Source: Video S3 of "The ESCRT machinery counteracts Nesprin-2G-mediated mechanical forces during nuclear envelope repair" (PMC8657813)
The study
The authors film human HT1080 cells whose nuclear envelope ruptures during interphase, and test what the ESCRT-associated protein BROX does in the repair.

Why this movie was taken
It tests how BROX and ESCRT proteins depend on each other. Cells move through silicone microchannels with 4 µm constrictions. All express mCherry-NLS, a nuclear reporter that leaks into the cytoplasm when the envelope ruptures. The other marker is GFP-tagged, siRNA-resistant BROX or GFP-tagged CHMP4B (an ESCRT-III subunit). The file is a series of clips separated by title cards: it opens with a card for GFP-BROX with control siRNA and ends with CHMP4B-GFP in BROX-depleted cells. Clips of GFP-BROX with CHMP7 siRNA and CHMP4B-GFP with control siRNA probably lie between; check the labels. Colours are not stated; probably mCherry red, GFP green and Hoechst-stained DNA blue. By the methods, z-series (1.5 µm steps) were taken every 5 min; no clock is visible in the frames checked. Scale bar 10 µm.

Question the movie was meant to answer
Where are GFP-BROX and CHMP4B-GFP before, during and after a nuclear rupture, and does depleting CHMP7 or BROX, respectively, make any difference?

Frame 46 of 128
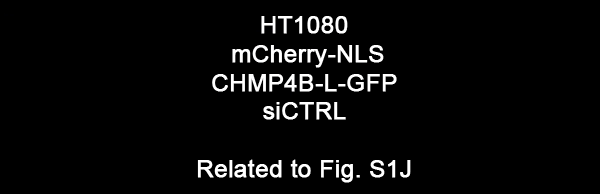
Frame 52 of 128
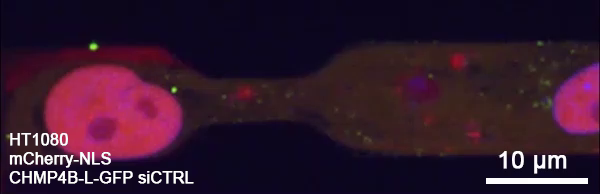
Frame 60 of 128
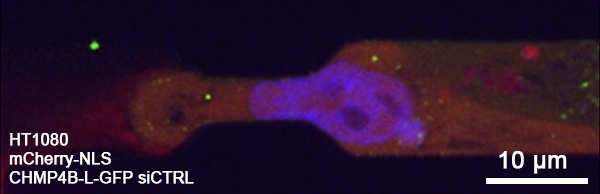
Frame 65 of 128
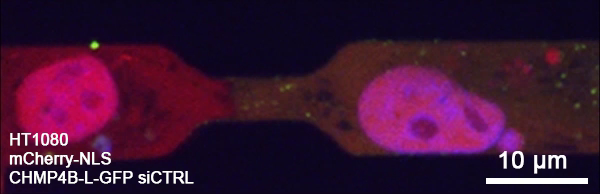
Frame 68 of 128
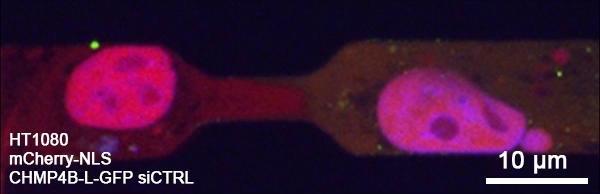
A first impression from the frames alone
The gap seems to differ between clips, narrowest in the BROX-depleted clip and widest in the CHMP4B/CHMP7-depleted clip. Seen in frames, rough by-eye estimates from the scale bars: the gap is about 2.5-2.7 µm in the BROX-depleted clip, 3.4 µm in both GFP-BROX clips, 4.2-4.4 µm in the CHMP4B control and 5.5-6 µm in the CHMP4B/CHMP7-depleted clip. The ratio of gap to channel width, which does not depend on the bar, also differs (about 0.3, 0.36, 0.4 and 0.48). The background states 4 µm for all. Inference: slow recovery after BROX depletion (about 80 versus 40 minutes) could come partly from a tighter squeeze. The wider gap could likewise have helped the CHMP7-depleted nucleus reseal without visible CHMP4B. The notes considered time in the gap but not gap width.

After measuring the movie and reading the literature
Unequal channel gaps partly reflect inconsistent scale bars
The gaps that cells squeeze through look different between the clips, but the widest one shrinks to about 4 micrometres with the scale bar the paper prints on the same cell in a figure, and these single cells cannot show whether a tighter gap slows repair of the nucleus.

Not testable here: which of two conflicting scale bars is right, and whether gap width changes repair, since no width-matched cells or raw stacks exist.

By each clip's own bar the gaps are 3.4, 2.8, 4.1, 5.5 and 2.7 µm in file order, one channel per condition. The BROX-depleted gap is not uniquely narrow: it ties with the GFP-BROX/CHMP7-depleted clip within edge blur. The 5.5 µm value depends on a doubtful bar. Figure S1J shows the same nucleus at the moment of frame 79; its bar gives 18 µm for nucleus plus bleb and 4.0 µm for the gap, the movie's gives 24 and 5.5 µm. The other 4 of 5 clips agree with their figures within about 10 %. The bar-free gap/channel ratio is 0.40, against 0.41 in the control, not 0.48. Constriction length leans slightly the other way: 10.7 µm by the movie bar lies within the range of the other clips, 8.1 µm by the figure bar just below it. A spread of about 2.5-4 µm survives. Gaps vary in 2 of 2 other channel movies without following BROX: WT 3.0 µm (mmc6), WT 5.2 and knockout 4.7 µm (mmc9).

Gap and repair: in 5 of 5 traced cells the reporter stays low while the ruptured nucleus is in the gap and rises around exit. The three tightest gaps, 2.7-3.0 µm, held the nucleus 6, at least 8 and 6 frames; the three wider ones 3, 3 and 2. Ten frames after rupture the siBROX and mmc6 BROX-WT cells stood at 57 % and 42 % of the pre-rupture ratio, CHMP4B control and CHMP7-depleted cells at 76 % and 70 %. This favours the reader's first idea, and the BROX-WT cell was slower than the siBROX cell. But it is six cells, two of the three tight ones lack a repair factor, and dwell may be cause or consequence. So for these clips I cannot tell. The second idea, that a wide gap rescued the CHMP7-depleted nucleus, is not supported: its relative gap equals the control.

Neither touches the paper's delay, measured in unconfined cells (60-61 per group); the channel panels this movie illustrates score recruitment. Resealing without CHMP7 in HT1080 by about 2 h is known (PMC5896979).

Verdict: a difference partly real and partly a scale-bar conflict in 1 of 5 clips; consequences for repair untested.

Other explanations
1. A tighter gap prolongs leakage in single cells (about 25 % as a real contributor). For: the three tightest gaps (2.7, 2.8, 3.0 µm: siBROX, GFP-BROX siCHMP7, mmc6 BROX-WT) held the ruptured nucleus about 6, at least 8 and 6 frames; the three wider ones about 3, 3 and 2 frames (30-34 and stills; frame = 5 min by Methods). Ten frames after rupture the siBROX and mmc6 BROX-WT ratios were about 57 % and 42 % of pre-rupture, against 76 % and 70 % in CHMP4B siCTRL and siCHMP7; GFP-BROX siCTRL had 93 % by eight frames. Against: 6 cells, 2 of the 3 tight ones lack a repair factor, the GFP-BROX siCHMP7 recovery was judged by eye only, and dwell could cause or follow poor repair.
2. A wide gap helped the CHMP7-depleted nucleus reseal (about 7 %). Against: its ratio, and its gap on the figure bar, equal the control.
3. BROX loss slows repair in these clips independently of gap: not shown here. The siBROX cell (62 % at 60 min) was faster than the BROX-WT cell in mmc6 (about 48 %).
4. All differences are display artefact (about 10 %). Against: bar-free ratios differ.
5. Different focal planes through sloping walls: not testable.

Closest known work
Nearest opened: PMC5896979. Same: HT1080, microfluidic constrictions, CHMP7 depletion lengthens rupture, yet by 2 h the ratio is similar to control. Differs: other device, no gap-by-gap calibration in the passages read. This already covers resealing without CHMP7. Left as new: only the 1.3x bar conflict in one clip, a presentation matter, and an untested hint that tight gaps go with long dwell.
PMC8657813 (source, opened): gap not measured in the passages read.
PMC4833568: tried, not in the open collection.
PMC8743577, PMC10427377, PMC11208511: search openings only; no test of gap width against BROX repair seen there.

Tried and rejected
Noise grain as calibration: inconclusive. Constriction length as ruler: inconclusive, leaning slightly to the movie bar. Whole-height edge fit in GFP-BROX siCHMP7: contaminated by label text, replaced by separate wall fits. mmc6 L350A fit failed. GFP-BROX siCHMP7 recovery not traced. First script crashed. My earlier wording that both CHMP4B cells regained 70-76 % in 45-50 min after leaving the gap was loose: seven frames after exit it is about 67 % (siBROX), 76 % (siCTRL) and 59 % (siCHMP7).

